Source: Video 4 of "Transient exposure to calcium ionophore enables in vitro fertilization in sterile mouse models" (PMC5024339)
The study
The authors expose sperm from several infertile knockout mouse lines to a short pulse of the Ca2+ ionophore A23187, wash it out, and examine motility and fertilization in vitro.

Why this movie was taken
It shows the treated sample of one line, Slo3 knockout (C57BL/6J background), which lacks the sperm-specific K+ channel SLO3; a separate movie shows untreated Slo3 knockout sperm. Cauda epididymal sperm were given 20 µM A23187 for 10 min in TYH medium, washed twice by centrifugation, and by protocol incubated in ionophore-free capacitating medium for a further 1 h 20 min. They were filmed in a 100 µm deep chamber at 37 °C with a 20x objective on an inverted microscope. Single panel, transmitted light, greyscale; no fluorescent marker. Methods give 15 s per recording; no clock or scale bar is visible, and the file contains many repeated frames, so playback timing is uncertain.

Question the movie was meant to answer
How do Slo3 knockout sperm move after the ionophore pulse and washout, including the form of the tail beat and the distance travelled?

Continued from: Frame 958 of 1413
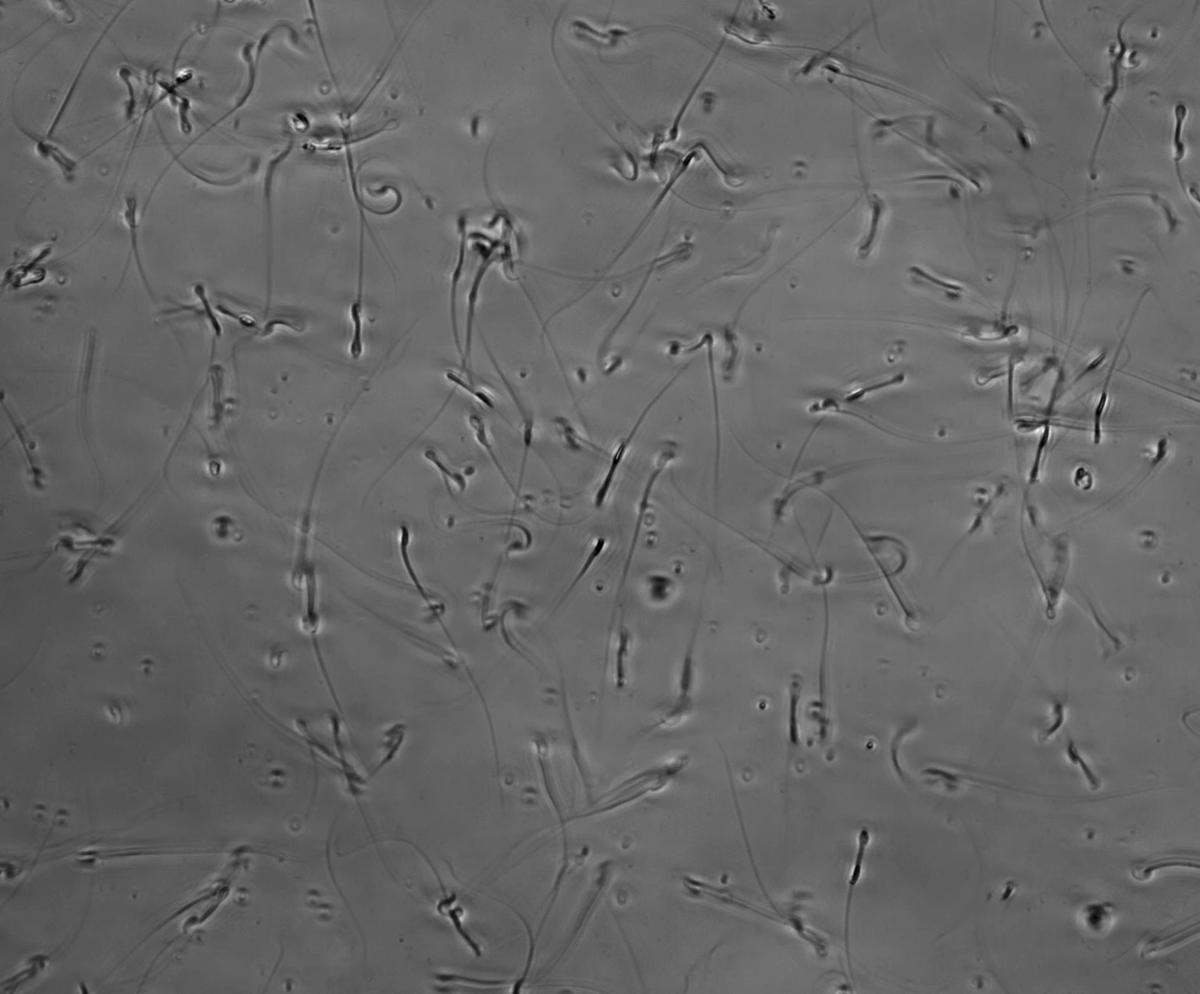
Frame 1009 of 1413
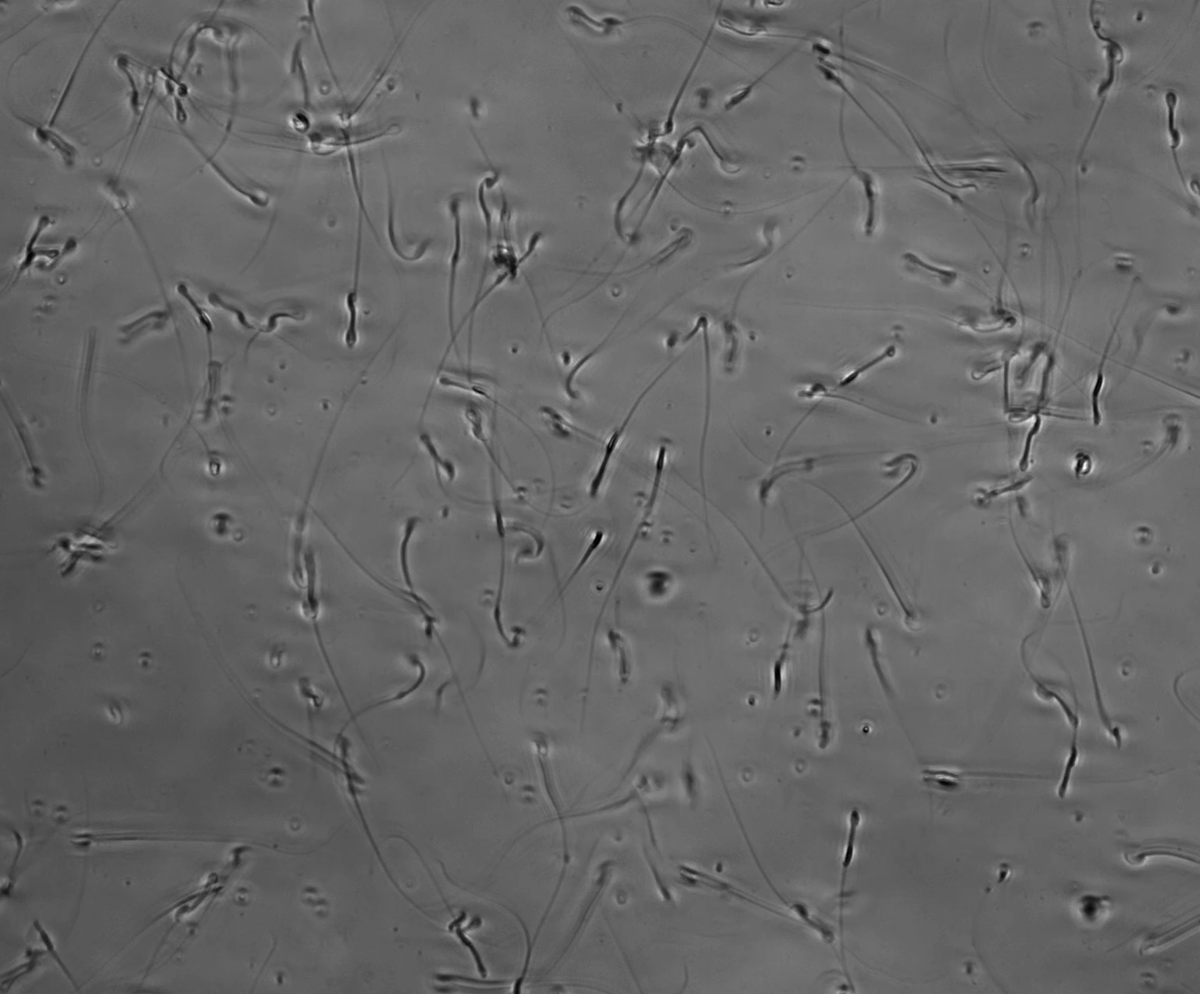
The bent axonemes now release bends gradually as well as cycling through them. Beside the rounded body, the coiled front end of a sperm loosens from spiral to hook, and what is probably the same cell ends as an open J. Near the centre, a tethered sperm keeps its anterior end arched to the same side through the first half of the interval, then straightens progressively over several images without leaving. These ordered changes support slow relaxation of dynein-driven curvature, possibly as local Ca2+ falls, although a fast beat sampled at drifting phases could imitate them.

Other cells keep a different rhythm. Right of the upper central cluster, one sperm hooks, extends and hooks again to the same side, while a neighbour sweeps from straight into a J and partly reopens in place. That recurring one-sidedness fits hyperactivation-like bending, but neither cell gains clear ground.

The isolated hairpin remains folded. So the treated population still shows sustained power output but uneven bend control, with no uniform recovery of shape or travel.

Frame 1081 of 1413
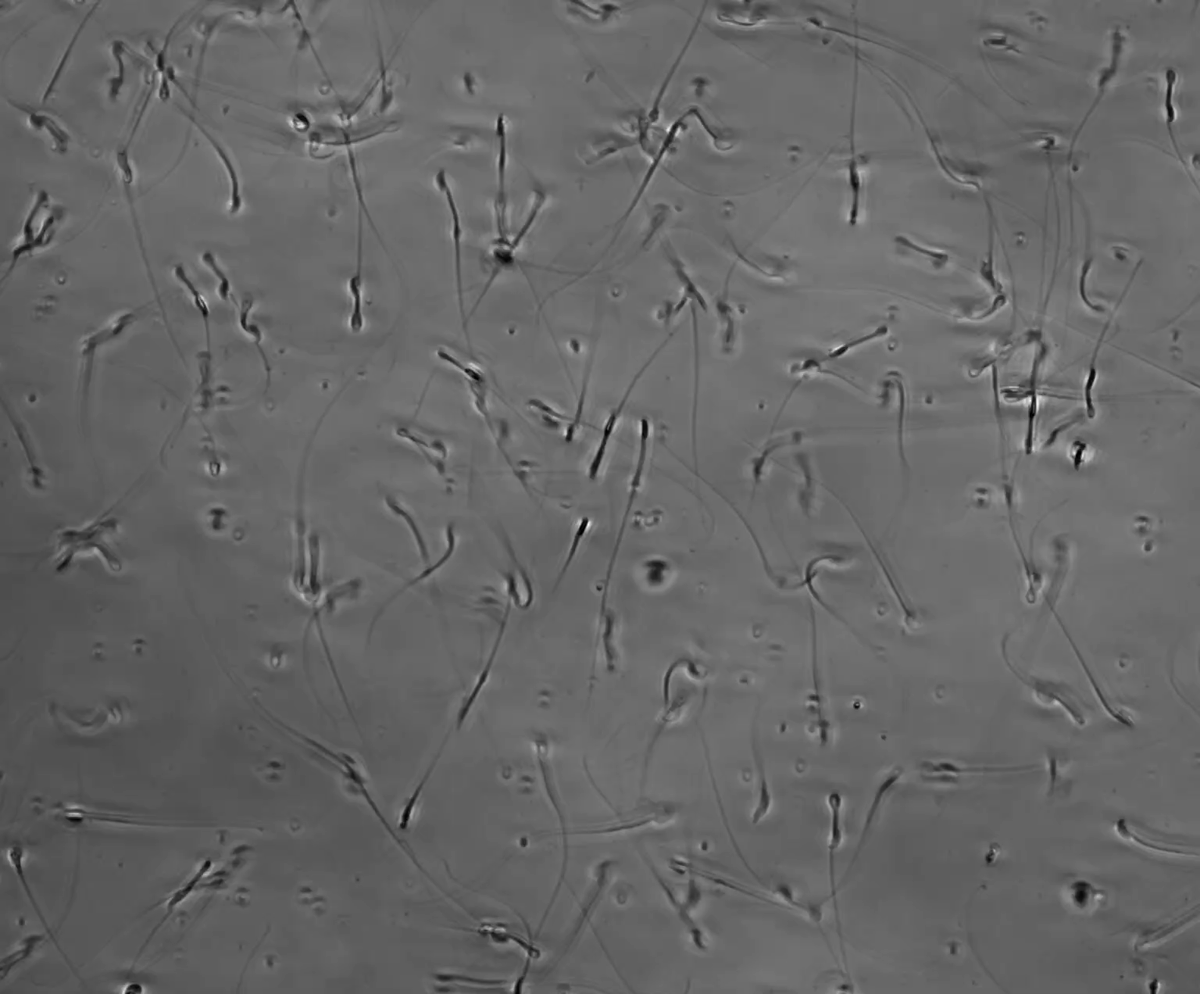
The motile sperm keep two modes: large bends worked in place, and travel with a nearly straight front end. Near the centre, the tethered sperm that earlier arched and relaxed is straight at first, then bends its anterior end to the opposite side, and straightens again over several images without leaving. Its dynein activity therefore switches across the axoneme, slowly and through a straight phase. That makes the earlier arch look like one half of a slow two-sided cycle rather than a fixed one-sided bias, and weakens the suggestion that its straightening marked falling Ca2+. A fast beat sampled at drifting phases could still imitate it.

In the cluster right of the rounded body, a captured sperm alternates between curled and nearly straight, so its dynein still has ATP.

Right of centre, what is probably one free sperm advances through successive images by at least a head-and-midpiece length, with its front end nearly straight until it curves slightly and blurs late. A nearby cell keeps a same-sided hook and gains little ground. Pronounced bending fits Ca2+-supported, hyperactivation-like motility in some cells, but the response remains uneven, and many sharply folded neighbours stay folded.

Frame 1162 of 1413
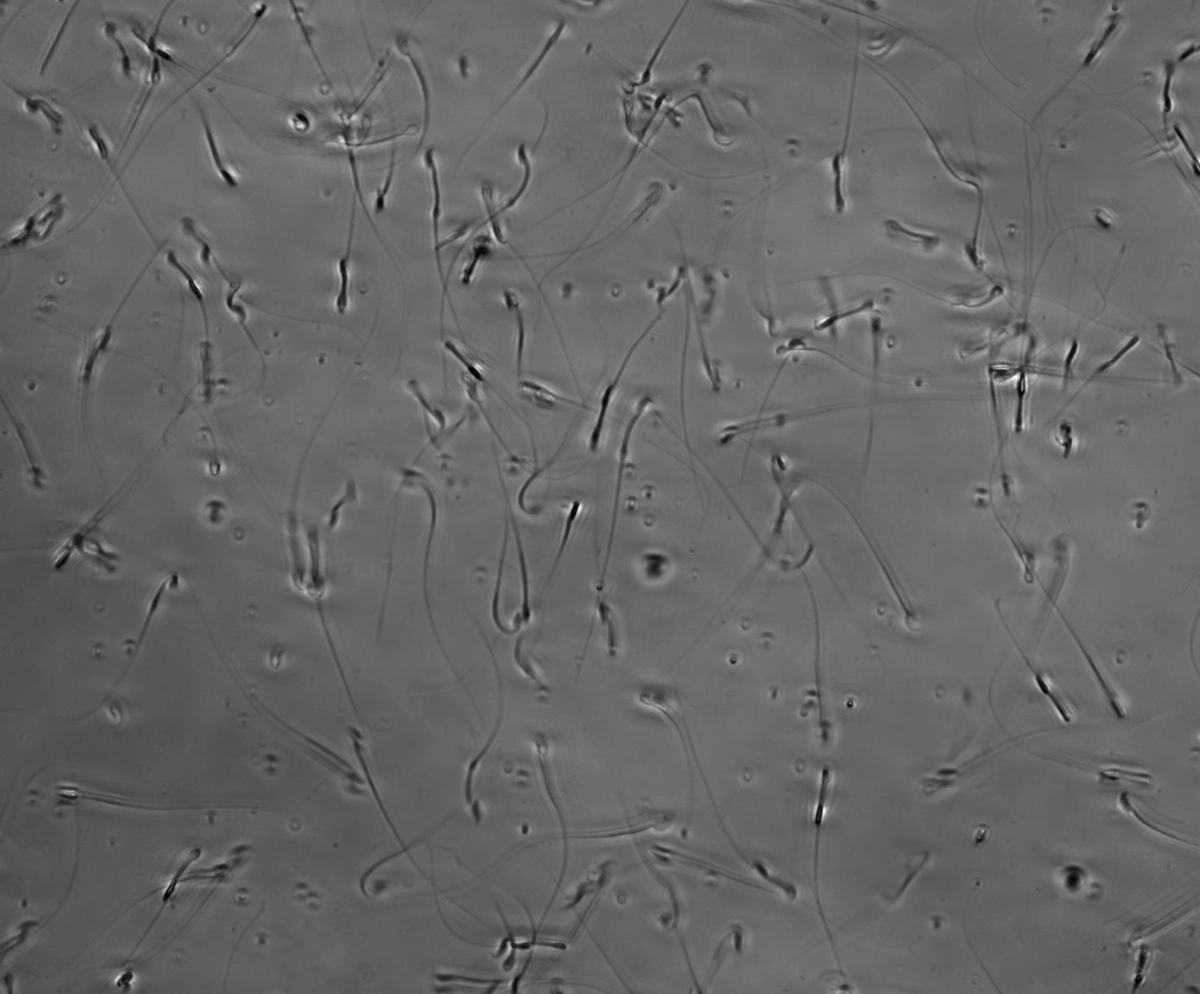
The motile sperm still convert dynein force into recurring bends, and one now combines them with net travel. Above the central cluster, what is probably one cell goes from straight to a J-shaped hook, nearly straightens, then hooks again to the same side, while its front advances by a little more than a head-and-midpiece length. That softens my division between bending in place and straighter travel: strong one-sided curvature can also carry a cell forward, as expected of Ca2+-biased, hyperactivation-like bending, though the sampling may miss beats.

Beside the rounded body, a sperm's front end winds from a J into a tight spiral through the middle of the interval, with its head at the centre of the coil, and a broad arch lies there by the end, so its curvature is probably reversible. The tethered sperm near the centre stays almost straight until the last image, then arches to the side opposite its last bend. Its long pause argues against a strictly regular cycle, unless faster bends were missed.

Sharply folded cells keep their folds, so sustained beating elsewhere has not brought uniform recovery of shape.

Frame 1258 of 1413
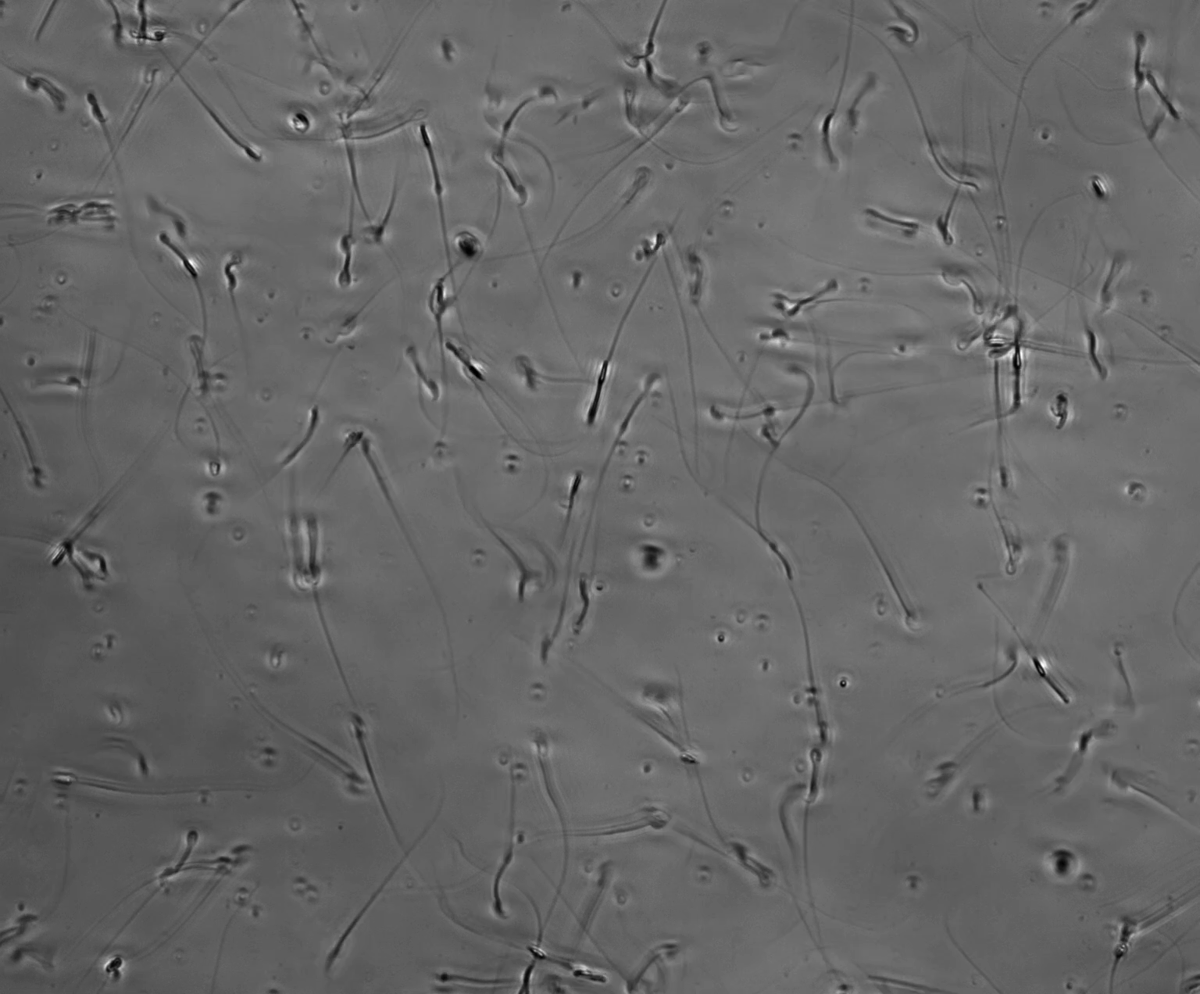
The motile axonemes keep reshaping, and one strong bend persists before it gives way. Right of the central cluster, a sperm keeps its front end turned up in a broad U in every image until just before the close, while its thin tail runs back out of the bend. Then the U blurs and the cell is nearly straight within an image or two, although crossing tails make the last step less certain. A long hold with sudden release fits lingering Ca2+ bias on dynein, and the unbroken run of images makes a fast beat caught repeatedly at one phase unlikely.

Left of the central cluster, probably one sperm partly straightens from its hook, arches widely, and hooks again to the same side, while its front shifts by less than a head-and-midpiece length. That again fits hyperactivation-like bending with little progress. Below the cluster, by contrast, what is probably one free sperm bends and straightens repeatedly as it works steadily across the open area for more than two head-and-midpiece lengths.

The large lower-left hairpin stays folded. The upright hairpin on the left also keeps its fold, though one arm bows slightly and returns, so it may be weakly active.

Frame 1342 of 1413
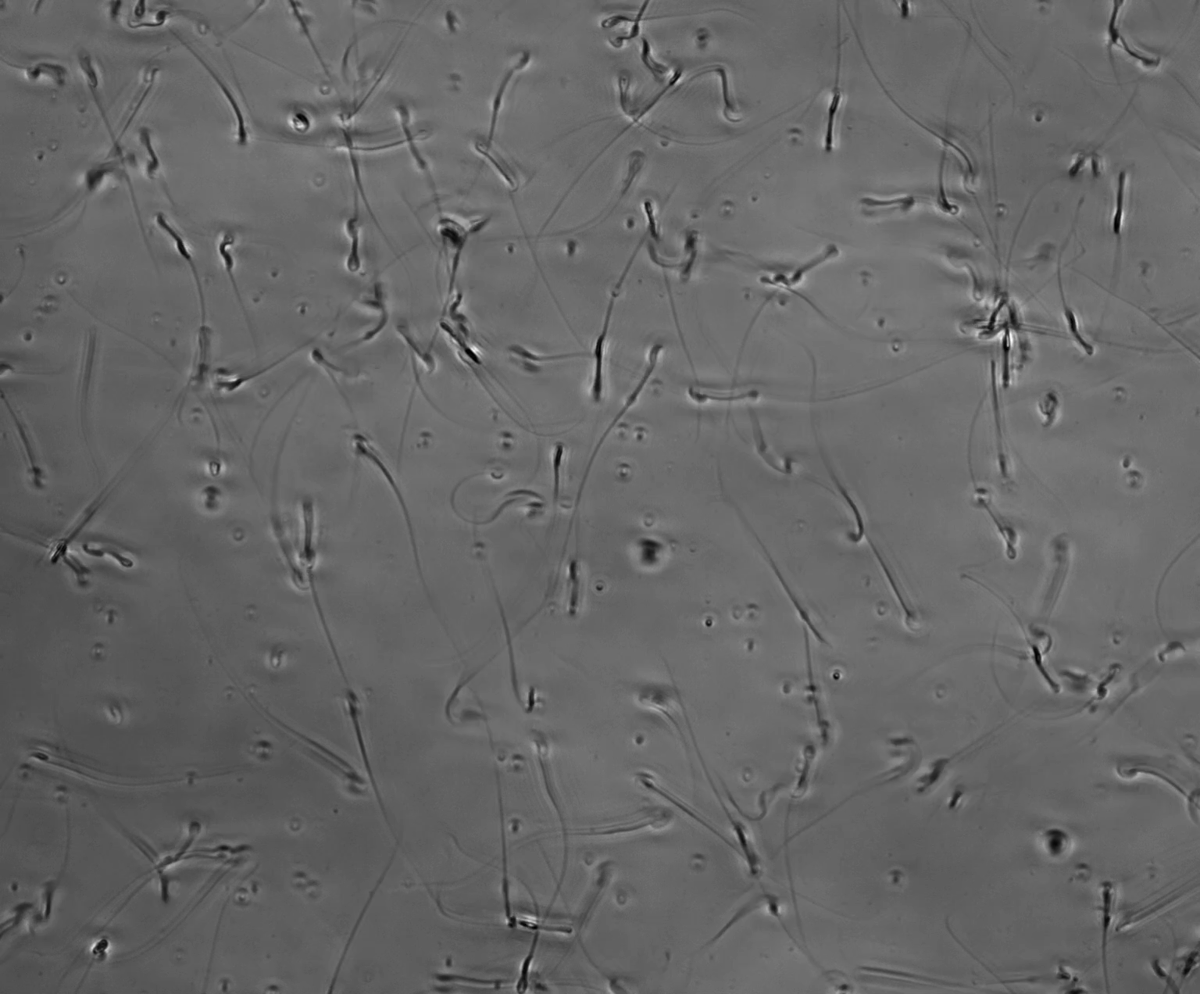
The free sperm now pair strong, changing bends with net travel. Left of the central cluster, what is probably one cell goes from straight to hooked, then S-shaped, then nearly straight, as its front advances by about a head-and-midpiece length. The S-shape puts opposing curvature along one axoneme, so dynein activity is probably still alternating between sides as the bend propagates. Right of the cluster, the sperm released from its broad U hooks and straightens again while working about a head-and-midpiece length along another sperm's tail. A different sperm enters from above and hooks repeatedly as it moves nearly two such lengths toward a straighter neighbour. All fit vigorous, possibly hyperactivation-like motility without SLO3, but none proves an ionophore effect.

Another sperm arrives near the first and stays, its rear tail held in the same broad C in image after image while its anterior end flexes. Attachment or locally sustained, Ca2+-biased curvature could explain this; a fast beat sampled repeatedly is less likely.

The upright hairpin's arm bows again, and a small loop shows below its fold late, so it may flex, unless a passing sperm overlaps it. The large lower-left hairpin remains folded.

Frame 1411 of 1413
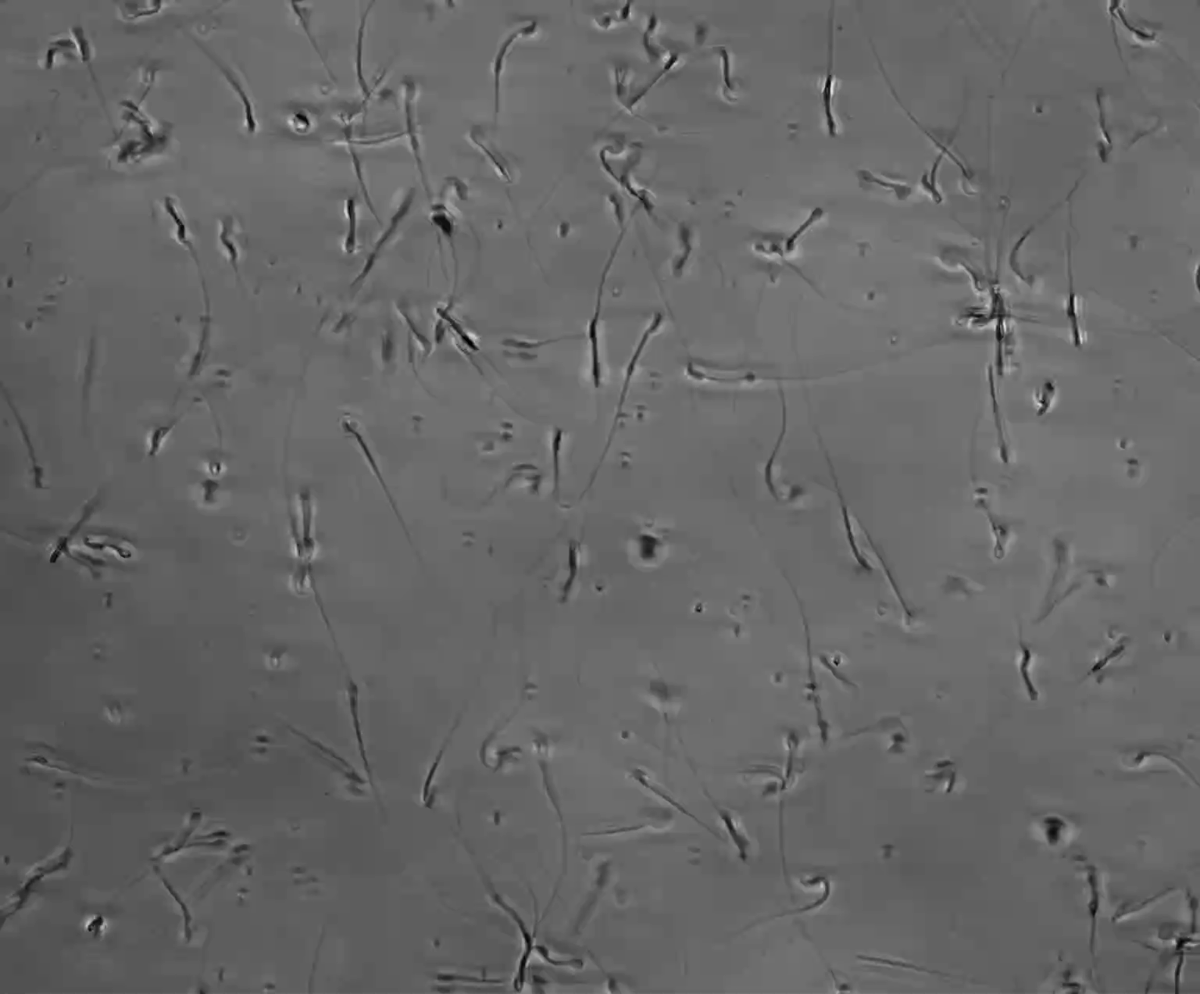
The tethered axonemes keep reversing large bends right up to the close. Above the central cluster, one sperm's anterior end goes from a U to a closed loop, arches the opposite way, returns to a U, then coils upward, all in one place. Bending to both sides means dynein activity is still switching across the axoneme, so a Ca2+-locked hook is unlikely in this cell.

Right of the cluster, what is probably one sperm hooks, arches the other way, straightens and hooks again, ending less than a head-and-midpiece length ahead. Near it, the earlier hooked sperm straightens against its straighter neighbour. On the left, the upright hairpin's arms bow apart and close again, supporting a small flex or push rather than rescue. The large lower-left hairpin stays folded.

Overall, treated Slo3-null sperm include vigorous benders and several cells that travel well, alongside many folded cells with little progress. In the companion movie of untreated Slo3-null sperm, most cells stay where they are and only a few swim, although those few also hook deeply. That contrast fits an ionophore effect on how many cells move, but one movie of each cannot establish it.

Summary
Dynein sliding bends the sperm axoneme, and Ca2+ biases it toward deeper, asymmetric bends. SLO3 normally hyperpolarizes the membrane during capacitation and so favours CatSper Ca2+ entry [PMC10342799]; A23187 supplies Ca2+ without that step. The file holds only about 175 distinct images, roughly one every eight frames; if the recording lasted 15 s they are about 85 ms apart, so slow bends can be followed and fast beats may be missed. From frame 1, straight, hooked and folded sperm coexist. Tethered cells cycle between hooked and straight by frames 124–253 and still bend to both sides near frame 1411, so motor power persists. One near the centre arches one way (about 940–988), straightens, and bends the other way (1030–1045). Free cells hook, arch and straighten as they go.

Free travel is substantial. Two sperm cross at the lower-left hairpin and leave in different directions (about 493–650), each covering two and a half head-and-midpiece lengths or more; two others cover about three (about 712–802). Another, bending deeply to both sides, makes slower progress past the central cells (about 184–484). Most folds persist. The isolated pair right of centre is probably two touching cells, and because some images seem to blend two moments, a moving head can look doubled.

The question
The movie largely answers this. After ionophore and washout, many Slo3-null sperm beat, some with deep hooks, C-shapes and S-shapes, and their travel ranges from none in tethered cells to about three head-and-midpiece lengths (near one tail's length) within roughly 90 frames, about a second if the timing holds. Some look hyperactivated, but fast beat frequency and asymmetry cannot be measured.

In the untreated Slo3-null movie most sperm stay put, many with a fixed bend, and only a few swim. Over comparable shares of each movie, about two thirds of the untreated head-and-midpiece outlines stay in place, against about a fifth here. The few untreated swimmers also form deep hooks, so the contrast lies in how many cells move, and probably how fast, more than in hook shape alone. Elsewhere, Slo3-null sperm also show reduced progressive and hyperactivated motility in vitro [PMC11128623]. This fits an ionophore effect, but the two movies differ in cell density, optics and uncertain timing, and replicates, vehicle and wild-type controls are needed.

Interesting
First, some strong bends are truly held. A U-shaped front end lasts through more than thirty successive images (about 982–1249) and is nearly straight by 1264; a loop left of centre lasts from about 298 to 493, then opens. Residual Ca2+ may differ between cells. That the bends are held is moderately secure; the Ca2+ cause is a guess. Simultaneous Ca2+ imaging and filming at several hundred frames per second would test it.

Second, a folded tail may still be powered. Near frames 407–496, the thin tail apparently emerging from a hairpin swings, so the fold may misdirect thrust rather than stop dynein. Confidence is low because other sperm cross there. High-speed imaging with a membrane dye, and osmotic adjustment before folding, would test this.

Third, sperm gather at shared attachment points, such as the right-hand tangle (frames 406 and 1411), yet one climbs partly out (about 436–484). Known ionophore-induced acrosomal exocytosis might make heads sticky, but centrifugation or glass adhesion could do the same. Clustering is clear; its cause is a guess. Lectin staining, unspun controls and non-adhesive chambers would test it.

